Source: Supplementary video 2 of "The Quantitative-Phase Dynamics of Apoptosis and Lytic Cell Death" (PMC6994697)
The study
The authors use quantitative phase imaging, a label-free method that measures dry mass at each pixel, to follow cultured prostate cell lines given toxic compounds. They ask whether shape and mass measurements alone can show if, when and how a cell dies.

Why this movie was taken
It is a single-cell example. A human prostate cancer cell (DU-145) is exposed to 0.1 µM doxorubicin. Right panel: phase image in grey, no dye shown; brighter means more dry mass per area (scale 0 to 3.5 pg/µm²). Left panels, top to bottom, against time in hours: mass (pg), area (µm²), density (pg/µm²), circularity, and Cell Dynamic Score (CDS, how much pixel values change between consecutive frames). The vertical red line is a time marked by the authors. A text line under the image gives the authors' own classification; describe the image independently of it. 10x objective, labelled 3 min/frame; traces run about 39.5 h. Scale bar 10 µm.

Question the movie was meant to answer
How do the cell's shape, outline and mass distribution change over time under the drug, and how fast?

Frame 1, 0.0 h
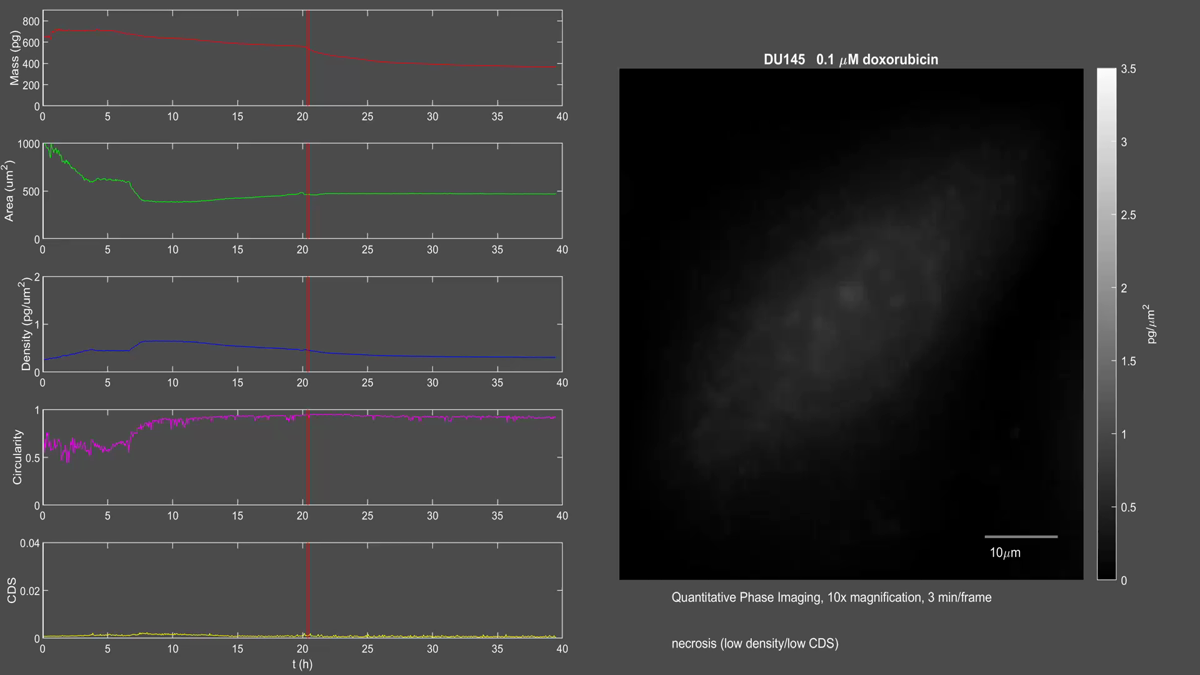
A single DU-145 cell, an adherent human prostate cancer line, is still flattened on its substrate, held there by adhesions and an actin cytoskeleton that keep its mass thinly spread. The phase signal comes mainly from proteins and other dry material, so it reports how mass is distributed but not which molecules are present. The cell is elongated, with two tapering ends that thin out gradually into the background. A broad, rounded central region is probably the nucleus, and the compact dense spots in and around it are probably nucleoli, perhaps with some cytoplasmic granules.

Doxorubicin is known to intercalate into DNA and trap topoisomerase II, causing double-strand breaks and disturbing transcription, including in nucleoli. DU-145 carries mutant p53 (PMC3866570), so the damage response probably cannot rely on normal p53 signalling. The experiment asks whether the cell then detaches, condenses, fragments or loses its contents.

At the start of the traces the cell holds about 650 pg at roughly 0.26 pg/µm², with circularity near 0.6–0.7 and very low CDS. That mass and density imply a footprint near 2500 µm², and the scale bar agrees. The plotted area reads only about 1000 µm², some 2.6 times too small, so I quote plotted areas for relative change only. The cell shows no rounding, blebbing or fragmentation, so it looks structurally intact, although one frame cannot reveal early molecular damage.

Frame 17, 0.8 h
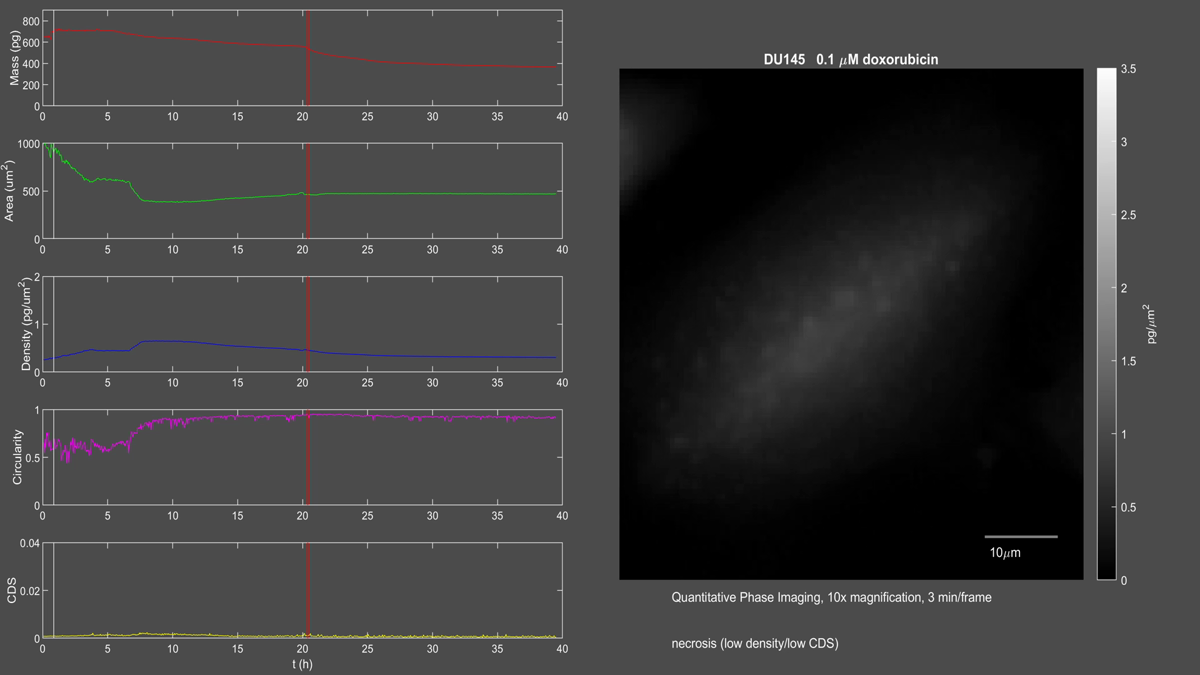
The cell stays attached but draws its mass inward from the flanks into a denser ridge along its long axis, most likely as actomyosin pulls the body narrower between its two anchored ends. The rounded nuclear region, distinct at first, loses its clear outline over about 50 min as this ridge builds up gradually. The nucleus is probably being squeezed lengthwise or covered by thicker cytoplasm. A few compact spots persist, consistent with nucleoli, while others lie toward the tapering ends and are more likely cytoplasmic granules.

Area is still close to its starting value and CDS stays very low, so this is slow remodelling without blebbing or rupture. Ordinary motility could explain it as well as early drug stress, and there is no untreated cell for comparison. The mass trace climbs by roughly 50 pg, about 8% in 50 min and too fast for growth, so it probably reflects outlining or background error, with the thinnest margins counted only once they thicken. A neighbouring cell has also moved in close to one flank.

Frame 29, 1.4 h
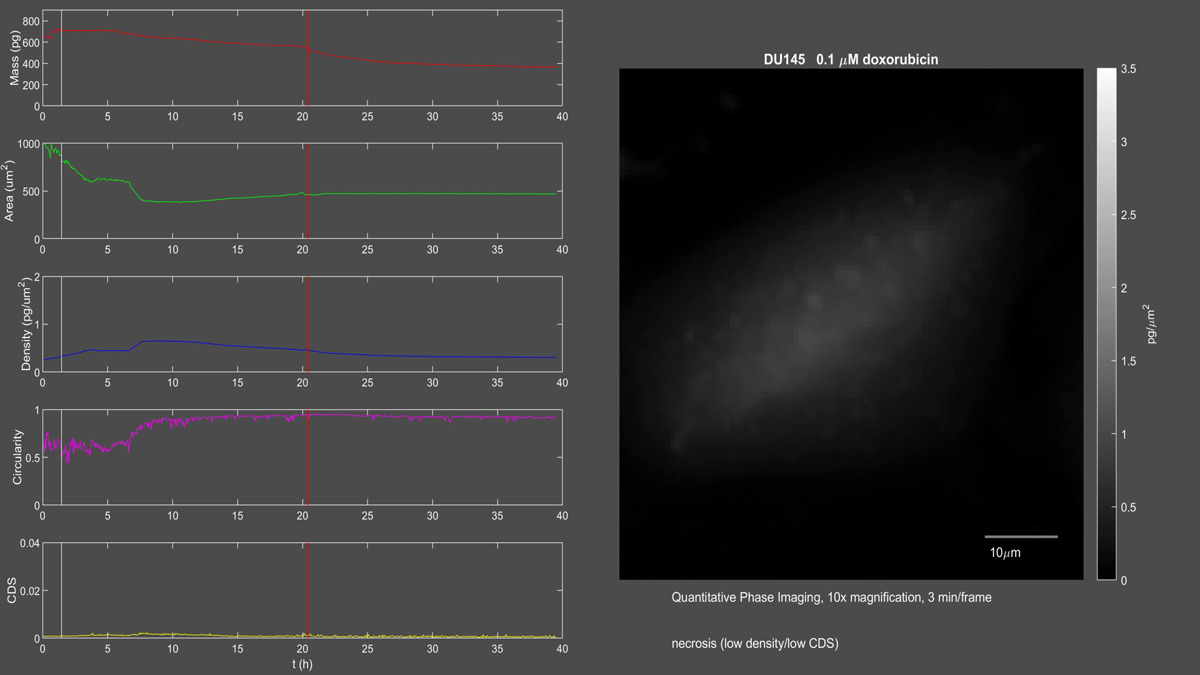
The cell is now giving up spread area: its thin margins withdraw and their contents join a thicker, spindle-shaped body. Measured area falls from roughly 950 to 850 µm² while mass stays near 700 pg, so the slight rise in mean density reflects compaction rather than growth or leakage. The narrow ridge has broadened gradually into this body, which weakens my earlier idea of a steady sideways squeeze along the long axis.

One end draws to a sharp point, and a thin strand trails from the other, probably a retraction fibre where adhesions still hold as actomyosin pulls the edge back. A faint, thin skirt persists along one flank, so detachment is incomplete. Small granules shift within the body, and no nuclear outline can be made out.

The neighbour has withdrawn, leaving only faint traces. CDS remains very low, with no blebbing or fragmentation. Early drug stress or ordinary motility could both produce this retraction.

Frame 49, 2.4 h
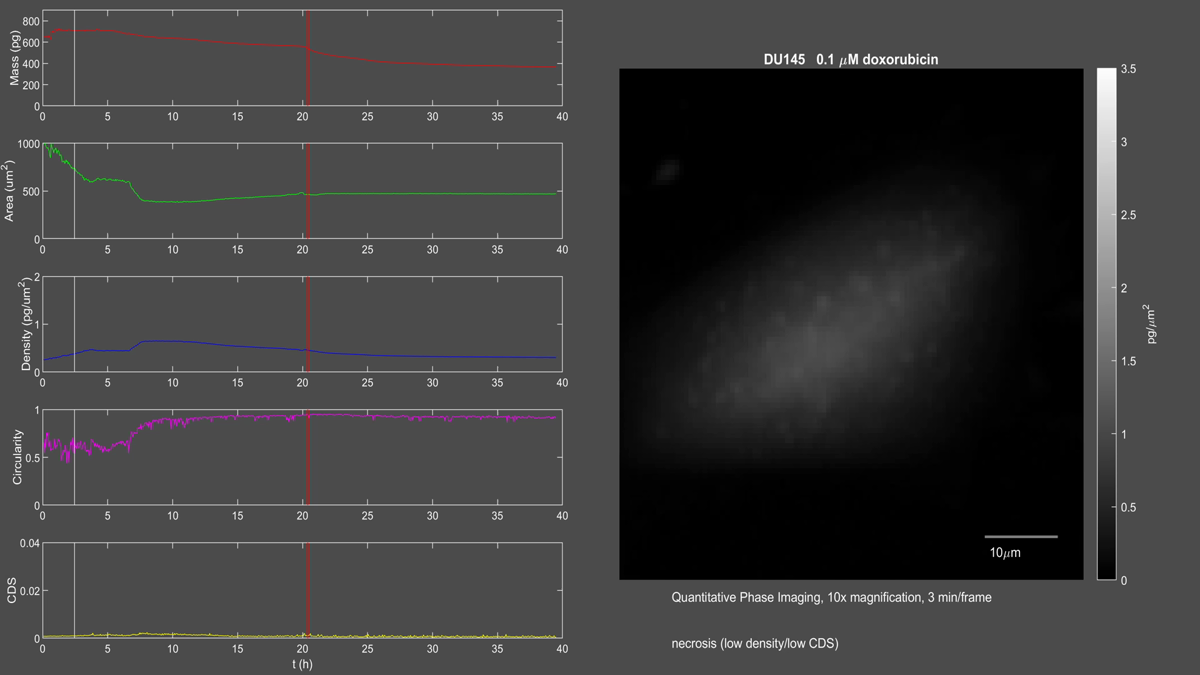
The cell keeps retracting, now losing length at its ends as well as its thin flanks, probably because adhesions there release and cortical actomyosin pulls the freed edge inward. The trailing strand fades early in the interval and the opposite sharp tip blunts, which fits the retraction-fibre idea without proving it. Area falls steadily from about 850 to roughly 720 µm² while mass stays near 700 pg, so the cell is piling the same material into a thicker body, densest in its middle and toward the formerly pointed end.

The cell has not rounded up: it remains elongated, with a soft, thin skirt, and circularity fluctuates around 0.5–0.65 without a clear rise. Remaining attachments probably hold its long axis. Small granules, perhaps vesicles or lipid droplets, change position, suggesting the cytoplasm is still mobile, though focus could contribute.

Near-constant mass and very low CDS argue against major leakage or blebbing so far. Sustained shrinkage makes a brief motility cycle less likely, but does not identify doxorubicin as the cause.

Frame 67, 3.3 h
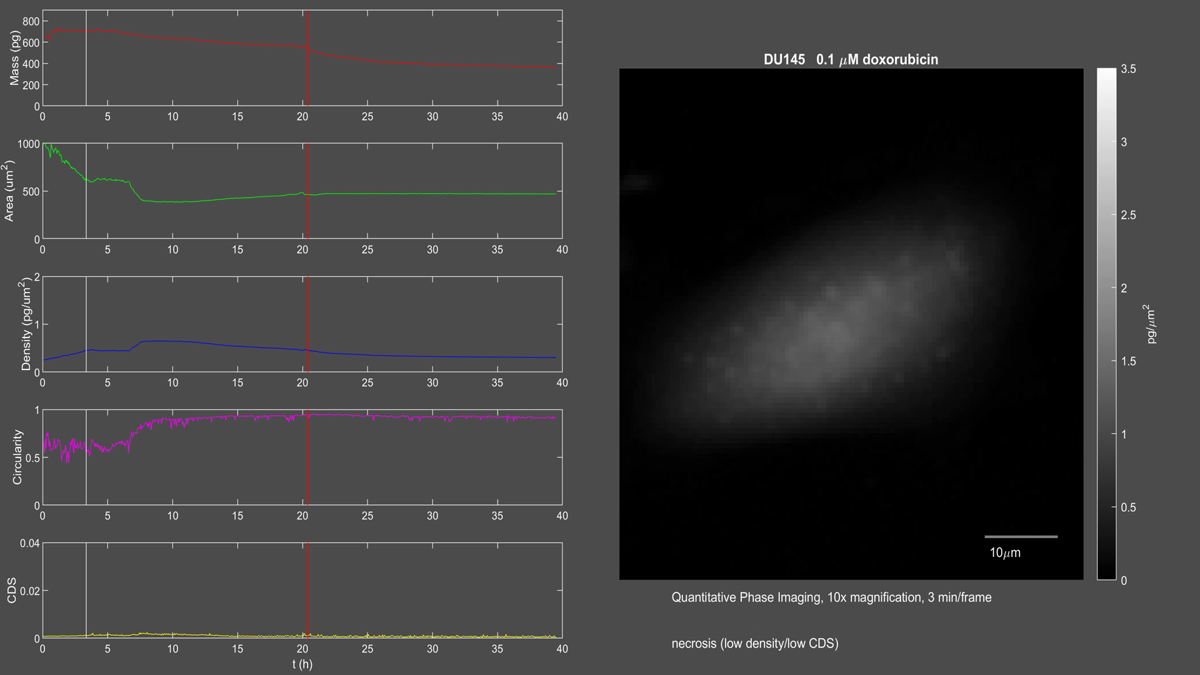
The cell packs the same contents into a smoother, thicker ellipsoid, as if a contracting cortex is drawing its remaining thin margin under the body. The skirt along one flank pulls in and the middle becomes visibly denser, most clearly in the last 20 min or so. Plotted area drops from about 735 to 625 µm² while mass holds near 710 pg, so this is still compaction without measurable loss.

The body narrows more than it shortens, losing about 5 µm of width but only 2 µm of length, and circularity stays near 0.6. Some adhesion or cytoskeletal support therefore probably still holds the long axis. The fall in area is beginning to ease, suggesting this phase of retraction is nearly finished. Granules keep shifting around the dense core, and CDS stays very low, with no blebs or fragments.

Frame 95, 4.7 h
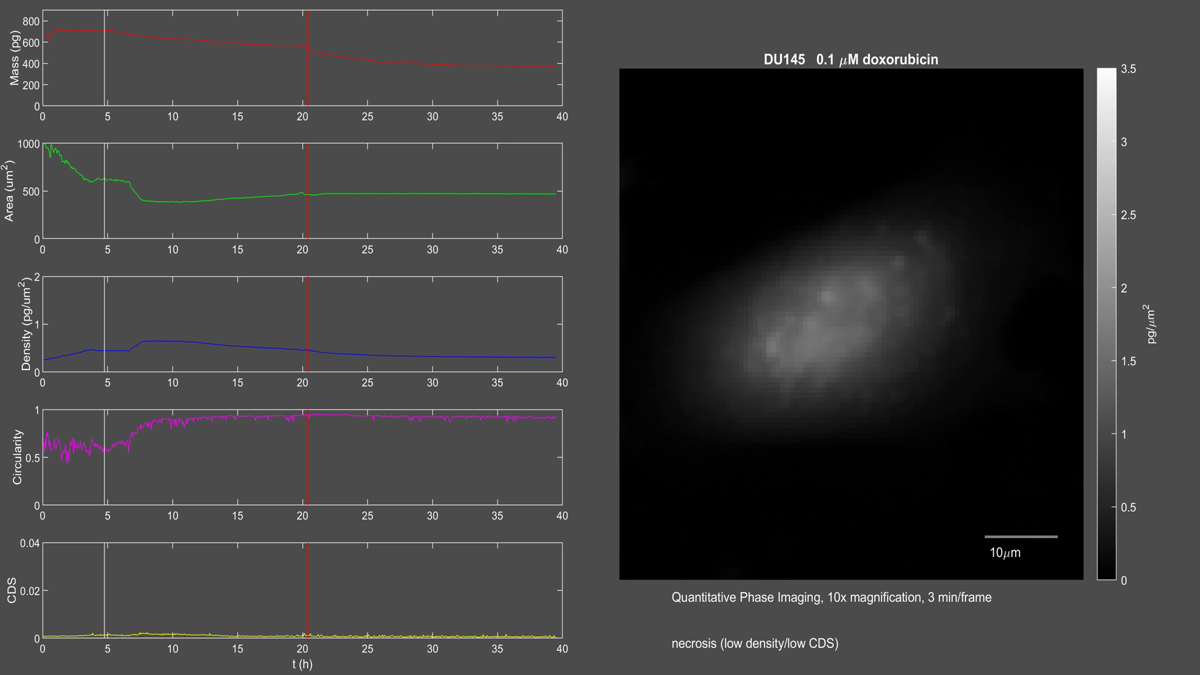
The cell stops shrinking and briefly spreads again at its margin, while its interior keeps moving inward. Plotted area bottoms out near 605 µm² at about 3.6–4.0 h, then recovers to about 625 µm² with mass steady near 710 pg, so the first retraction phase is over. From about 3.7 h a very thin sheet reaches out from one end and the adjoining flank, adding roughly 250 µm² of thin margin by 4.2 h. This is probably a lamella pushed out by actin and briefly re-anchored, which would mean that the cell is still alive and trying to hold its substrate.

Up to about 3.8 h the body narrows to a slim spindle. After that its dense core shortens and broadens into a compact oval, with higher mass per area, inside the widened skirt. The cytoskeleton is perhaps gathering organelles and cytoplasm around the nucleus into a taller centre, but the phase signal cannot separate greater height from more concentrated material. The skirt's return weakens my view that the margin was simply being drawn under the body.

Granules cluster in and around the core, and some stay distinct toward one end. Circularity remains near 0.6 and CDS very low, so the cell has neither rounded up fully nor blebbed.

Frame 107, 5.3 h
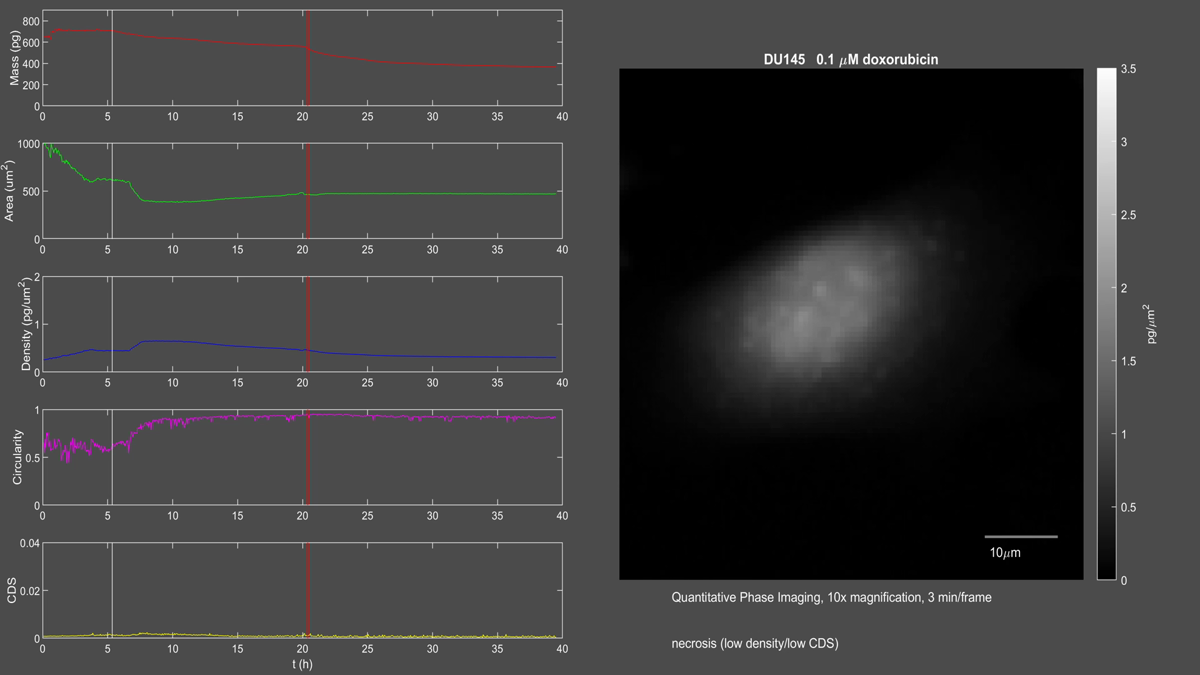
The cell holds its reduced footprint while its centre draws into a more distinct oval, with a steeper step between the dense core and the thin skirt. The core firms up gradually, mostly after about 5.0 h. Two compact spots keep nearly the same positions within it throughout, whereas granules near the ends shift or fade within minutes. This fits nucleoli held inside a nucleus, surrounded by mobile cytoplasmic vesicles, so the core is probably the nucleus with cytoplasm packed around and over it. Without a DNA stain, that remains a guess, and a dense oval is not evidence of chromatin condensation.

Area stays near 600 µm² and mass near 700 pg, so the cell is redistributing its contents with little measurable loss. The skirt remains broad on one flank and toward one end, and circularity stays around 0.6, so some adhesions probably still resist full rounding. CDS remains very low, with no blebs or fragments: cortical tension seems to be acting slowly, without the vigorous surface activity typical of apoptosis in other cells.

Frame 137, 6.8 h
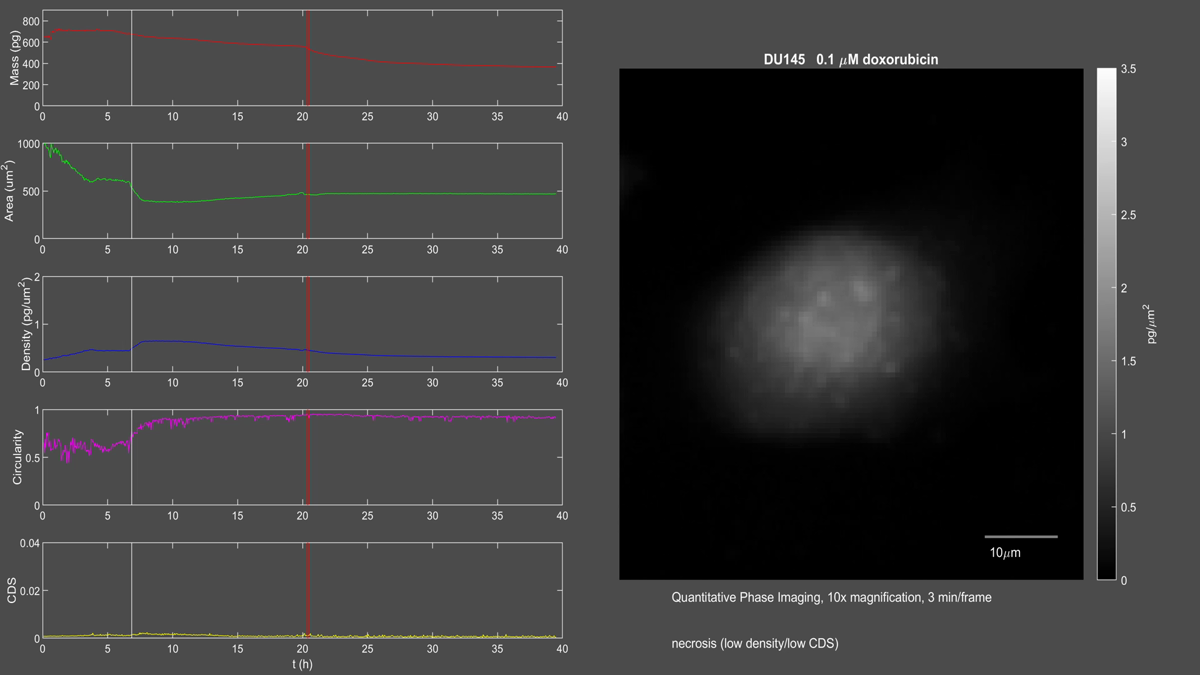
The cell is starting to round up, probably because the adhesions holding its tapered ends are giving way and cortical tension can now pull the whole body toward a dome. The order suggests two steps. Until about 6.3 h the dense body broadens sideways into the skirt while area stays near 600 µm². In the last half hour or so the faint ends withdraw, the margin becomes better defined, and area begins a steep fall as circularity climbs past its earlier 0.6 plateau.

The core looks less sharply set off than at 5.3 h, so its firming was temporary: material has spread into the flank rather than continuing to condense. Several compact spots persist together within it, still consistent with nucleoli, while peripheral granules come and go.

Mass has slipped slightly below 700 pg. This could be early leakage, but losing thin margins from the outline could do the same. CDS stays very low, without blebs or fragments, so rounding alone does not show that the cell has died.

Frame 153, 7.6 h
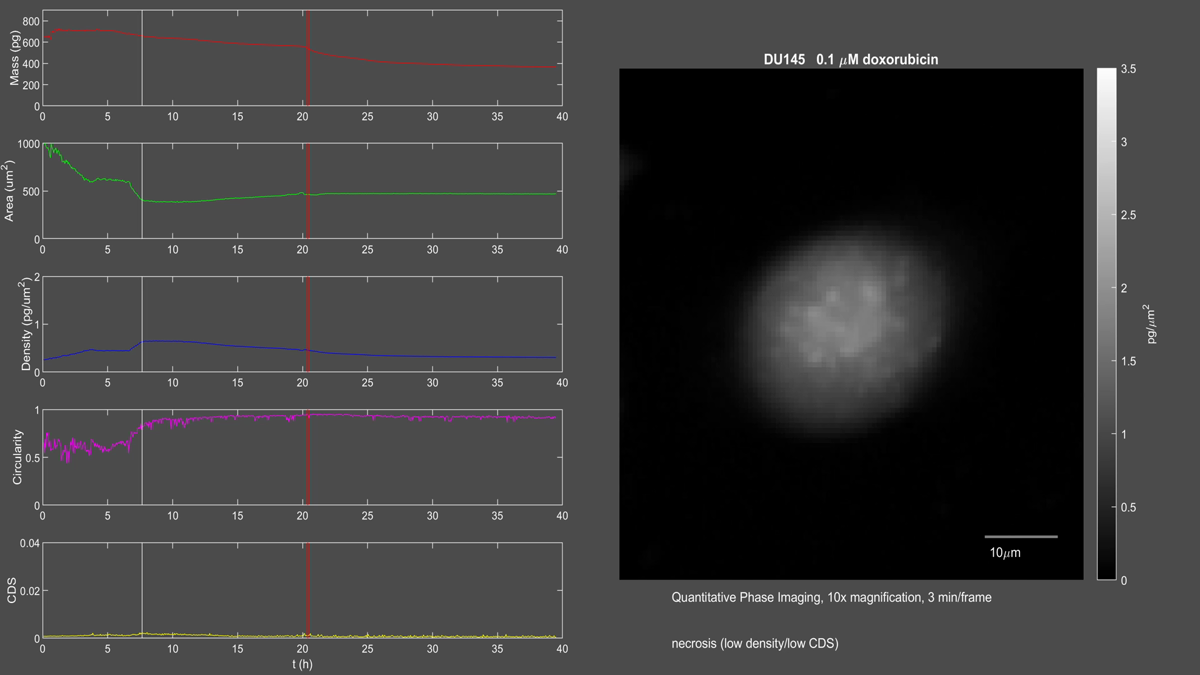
The cell completes its rounding within about an hour, probably because its last strong peripheral adhesions have let go and cortical tension can now pull the surface toward a compact dome. The margin retreats steadily throughout: plotted area falls from about 550 µm² to 515 by 7.0 h, 480 by 7.2 h and 410 at 7.6 h, an even rate that suggests progressive release rather than a single snap. A smooth oval edge encloses the body by about 7.2 h, while a very faint apron lingers at one end and shrinks. Circularity climbs past 0.8 and mass slips only slightly, from about 680 to 665 pg. The rise in density is therefore still mainly compaction, with no sign of rapid leakage.

Inside, a granular, denser centre becomes set off from a smoother outer zone, probably as organelles gather around the nucleus. Several compact spots keep their arrangement as the edge moves in. If they are nucleoli, their persistence argues against mitotic rounding, and no metaphase plate is visible either. CDS reaches its highest value so far but is still only about 0.002, and no blebs appear, so the cell has lost its spread shape without apoptotic-style surface activity.

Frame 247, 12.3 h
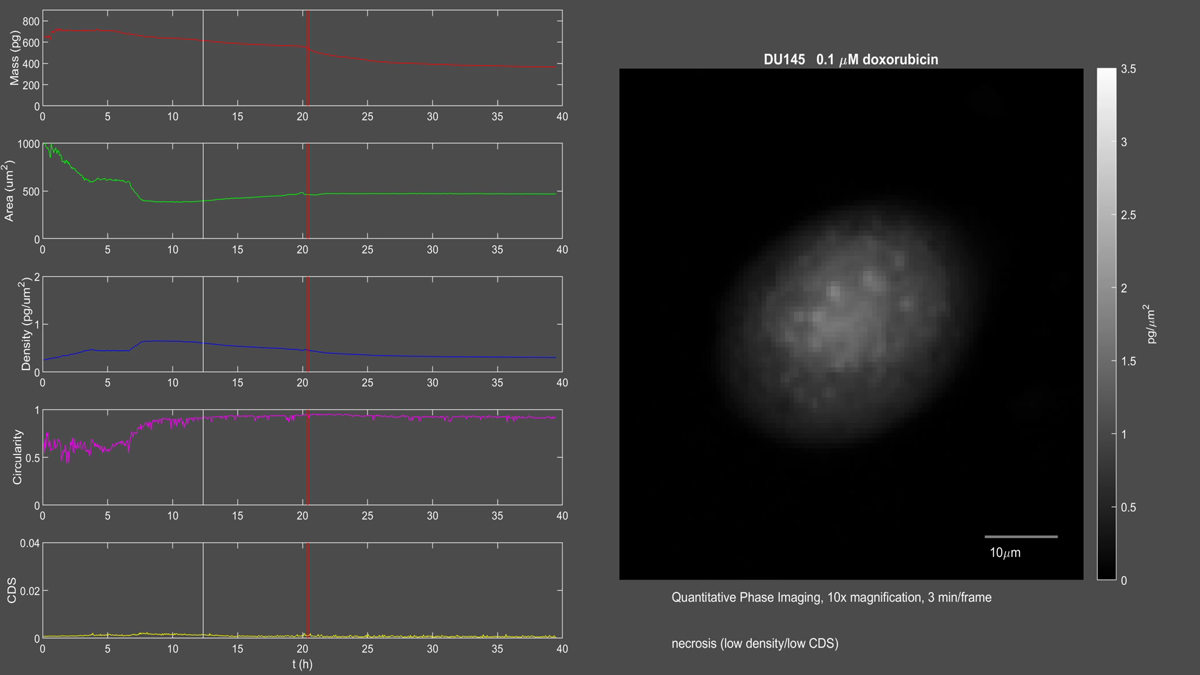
The cell moves from tightening to slow loosening, probably because it is starting to take up water and lose some of its contents. Until about 11 h it stays a compact, rounded body, with plotted area just below 400 µm² and circularity settling near 0.9. The centre gradually loses mass per area from about 10 h, and area then starts to creep back up. Mass drifts from about 665 to just under 620 pg. Water adds no dry mass, so swelling or flattening could thin the contents, but the falling total also suggests slow leakage or breakdown, without an abrupt rupture.

By 11.5–12.3 h granules stand out across the formerly smooth outer zone, either spreading there or being unmasked as the cytoplasm thins. They still change arrangement within half an hour, so the cytoplasm probably remains fluid and perhaps partly driven by motors, though less so than earlier. A few compact spots in the core hold their arrangement for hours by contrast, which supports reading them as nucleoli confined in a nucleus. CDS remains very low, with no blebs or fragments, so a slow, oncosis-like decline is plausible, but when the cell dies is still unclear.

